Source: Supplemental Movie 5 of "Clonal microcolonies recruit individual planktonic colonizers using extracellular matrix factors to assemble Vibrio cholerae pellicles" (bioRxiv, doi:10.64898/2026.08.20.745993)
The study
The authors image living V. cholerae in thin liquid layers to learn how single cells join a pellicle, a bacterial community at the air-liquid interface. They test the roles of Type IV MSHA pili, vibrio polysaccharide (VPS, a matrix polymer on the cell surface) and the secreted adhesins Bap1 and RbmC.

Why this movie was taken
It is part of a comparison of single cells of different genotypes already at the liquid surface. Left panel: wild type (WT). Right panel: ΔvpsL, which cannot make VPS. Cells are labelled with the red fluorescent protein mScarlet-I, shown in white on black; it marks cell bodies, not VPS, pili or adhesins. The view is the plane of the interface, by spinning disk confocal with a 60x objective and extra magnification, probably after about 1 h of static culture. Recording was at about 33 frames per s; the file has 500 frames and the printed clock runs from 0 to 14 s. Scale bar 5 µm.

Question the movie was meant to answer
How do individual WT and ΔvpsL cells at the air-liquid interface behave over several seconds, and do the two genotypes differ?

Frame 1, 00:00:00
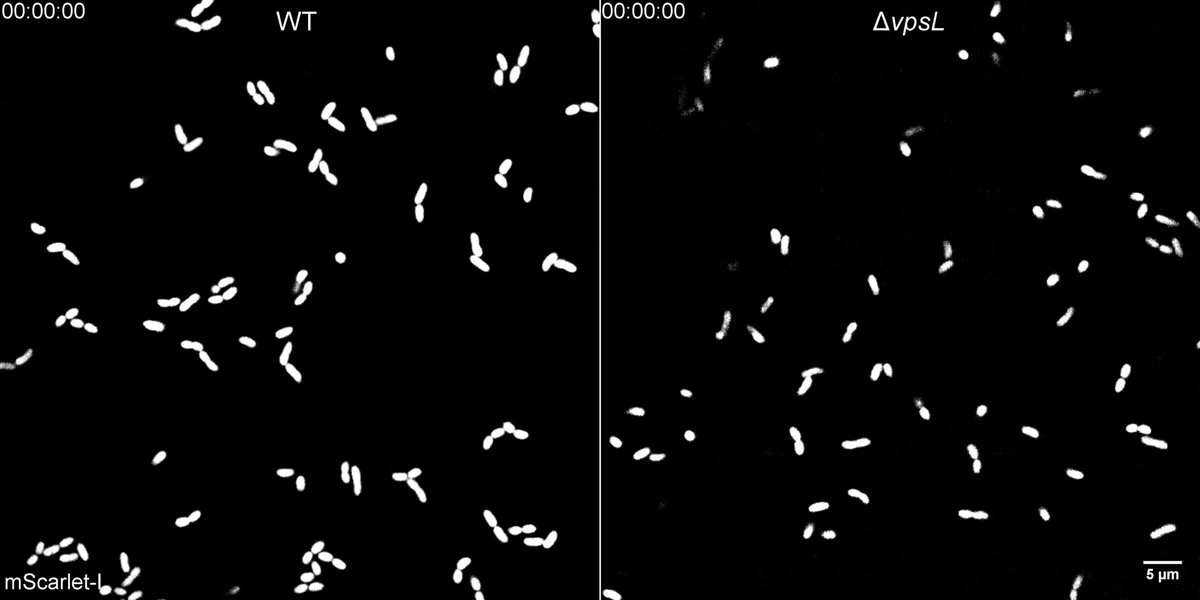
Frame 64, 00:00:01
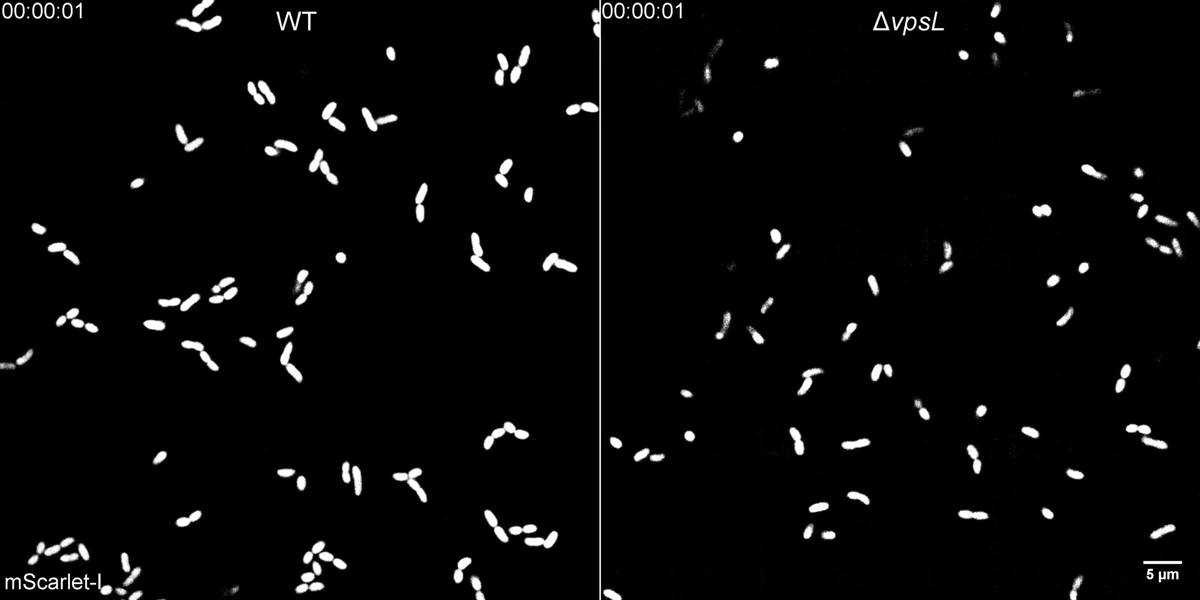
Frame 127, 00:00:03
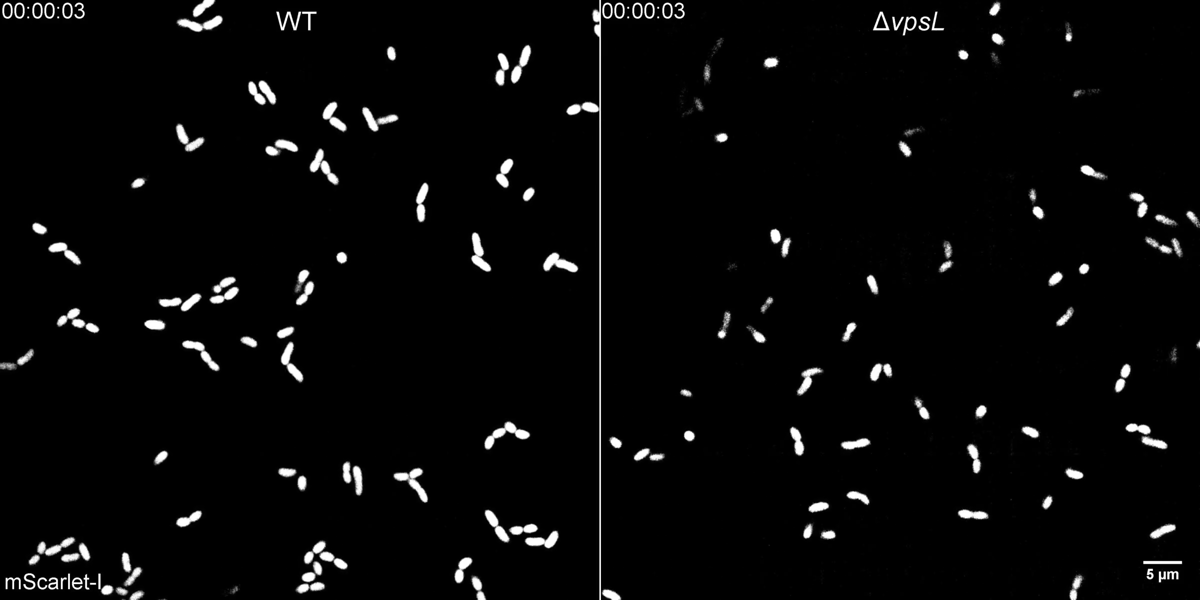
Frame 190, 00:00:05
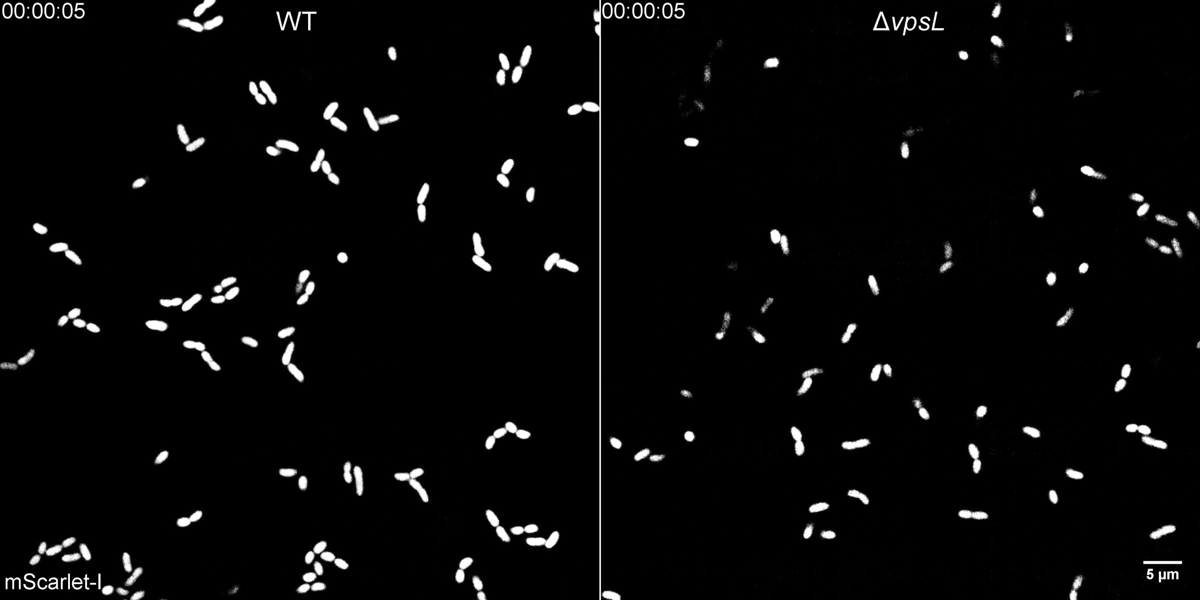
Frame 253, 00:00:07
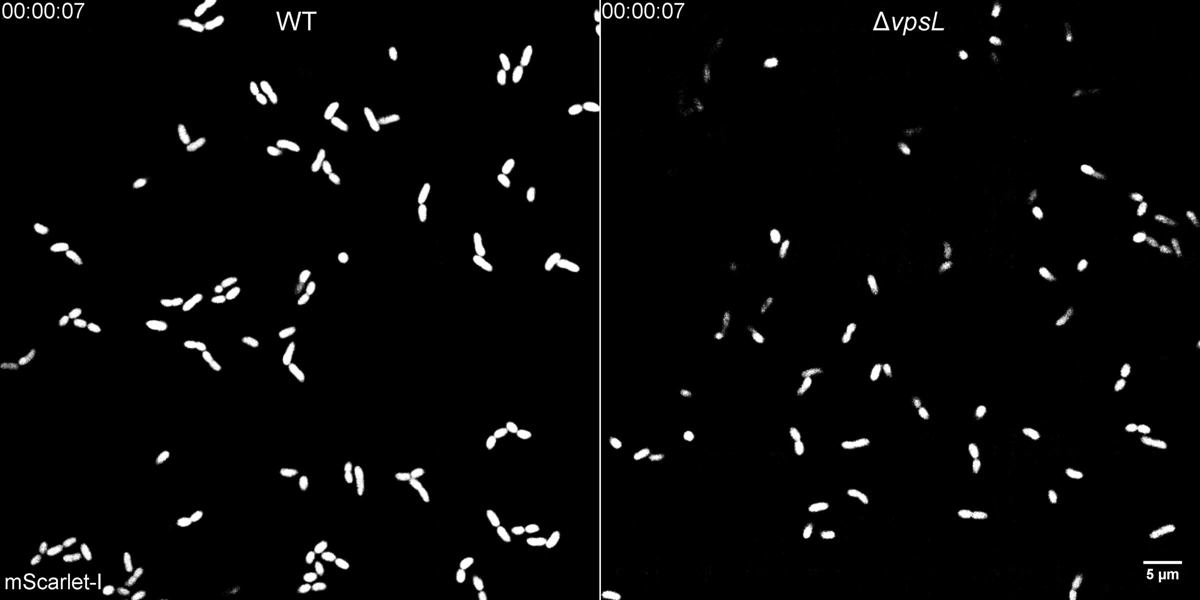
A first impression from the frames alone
A dim partner rises into the plane over 14 s while most of the field fades. The partner starts as a faint spot, is clearer by about frame 257, and is an oval approaching its neighbour's brightness from about 379 to 500. This runs against the general dimming, so bleaching cannot explain it and uniform focus drift is unlikely. The partner has probably tipped flatter toward the interface while its neighbour stays anchored. That would be gradual recruitment of a second cell without VPS, on a slower time scale than the hinging in the notes.

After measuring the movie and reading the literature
A bacterium tips into view beside its neighbour
In one pair of cholera bacteria lacking a surface sugar, the dim cell brightens and lengthens over 14 s while its neighbour's far end fades, which suggests that the pair, or just the dim cell, slowly tilts at the liquid surface rather than that a new cell joins the film.

Height was never recorded, so the tilt described here is inferred from one image plane and one pair. The source paper already concludes, from in-plane tracks, that cells without VPS sit more loosely at the air-liquid interface. The first reader noticed a delta-vpsL pair whose dim cell brightens while the field fades, and read it as recruitment of a second cell.

The brightening is real. In a fixed mask the partner's signal more than doubles over 14 s and its projected length grows from about 1.0 to 1.5 um; 100-frame means give 1.6-fold. With a separate, drift-corrected segmentation it rises 1.67-fold, the only one of at most 63 static delta-vpsL cells above 1.1 (the tool counted 68, including printed label). None of 107 WT objects exceeds 1.03. Nine of nine other static objects that began dim fell to 8-26%, so bleaching, display scaling and uniform focus drift do not explain it. One more faint object brightened, but it moved about 11 px and may be an arriving cell.

The neighbour changes too. The junction shifts half a pixel while the partner's outer edge advances 3.7 px and the neighbour's far edge withdraws 2.6 px. The neighbour fades more lopsidedly than any of 30 other bright cells, though the next is close behind (0.94 against 0.80). I therefore favour a two-cell body pitching slowly about its junction, at even odds. A hinge of the partner alone or the roll of a curved pair remains open. Against coupled rocking: fast fluctuations of the two cells are not opposed, the neighbour's loss includes bleaching and clipping, and a 1.6 px shift improves its fit.

Recruitment is not supported, though not excluded. The partner is present from frame 1, its jitter does not fall (a weak test, as other dim cells jitter as much), and it is still changing when the movie ends. It may tip back. Nor can the event be assigned to loss of VPS: WT offered one dim cell for comparison. The other four movies cannot show it.

The paper took these movies to capture gyration and plots lateral travel (Fig S4); I found no tilt measurement. On a solid surface, V. cholerae tethered by MSHA pili stand or lie and rotate (PMC8282333). What is left is a single slow example at a liquid surface: a new case of a known kind, useful mainly as a reminder that centroid tracks miss vertical motion. Fast z-stacks over a minute would decide.

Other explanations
1. Partner alone tips at a hinge, neighbour fixed (the reader's version). For: neighbour's far-end loss could be fading, as in other cells. Against: rank 1 of 31 in lopsided fading. Probability 0.3.
2. Whole pair slides along its axis. For: the bright cell alone fits a 1.6 px shift with gain 0.77 better than no shift (0.060 vs 0.140). Against: junction and near edge move only 0.5-0.7 px, and sliding does not double the partner's signal. Probability 0.05.
3. Uniform focus drift or field-wide surface change. Against: 9 of 9 other dim objects fade to 0.08-0.26, and the other cells within 95 px fall to 0.53-0.92. A very local change is not excluded. Probability 0.03.
4. Roll of a curved or S-shaped pair about its long axis. Nothing excludes it. Probability 0.15, overlapping with the best explanation.
5. Growth, division or new fluorescent protein: too fast for 14 s (established knowledge). Below 0.01.
6. Display scaling: it dims the other cells rather than brightening them. Probability 0.01.

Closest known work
Nearest opened: PMC8282333 (passages): V. cholerae on a solid surface, tethered by MSHA pili, stand on a pole or lie, mean angular speeds 8.5 and 3.0 rad/s. Same: pilus tethering leaves cells free to stand, lie or rotate. Differs: solid surface, single cells, fast circling, viscoelastic medium.
Source preprint 10.64898/2026.08.20.745993 (passages opened): same movie; reports in-plane looseness and gyration without VPS; no tilt or intensity.
Abstracts only: PMC6581867, Caulobacter pilus retraction turns cells upright within seconds, opposite direction and solid surface; PMC9568603, predivisional Caulobacter on beads; PMC7096442, MSHA retraction, an untested possible motor.
Left as new: one example of a slow (about 14 s) apparent tilt in an end-to-end pair at an air-liquid interface.

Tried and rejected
Sideways drift: WT 6 px, delta-vpsL 0.9 px; before correction 7 WT objects falsely exceeded 1.1, after it none. Rise as a common fate of dim cells: 0 of 9 others. A clear opposite case: the partner at (784,248) dims to 0.24 and swings in plane, but residual -2.0 MAD does not separate it from ordinary fading. Fast see-saw fluctuations: not found (+0.43). Falling jitter as a sign of fixation: not seen, and weak, since other dim cells jitter as much. Genotype contrast: WT had only 1 dim-at-start object, so absence in WT says little. Interface-tilt literature: no direct match.

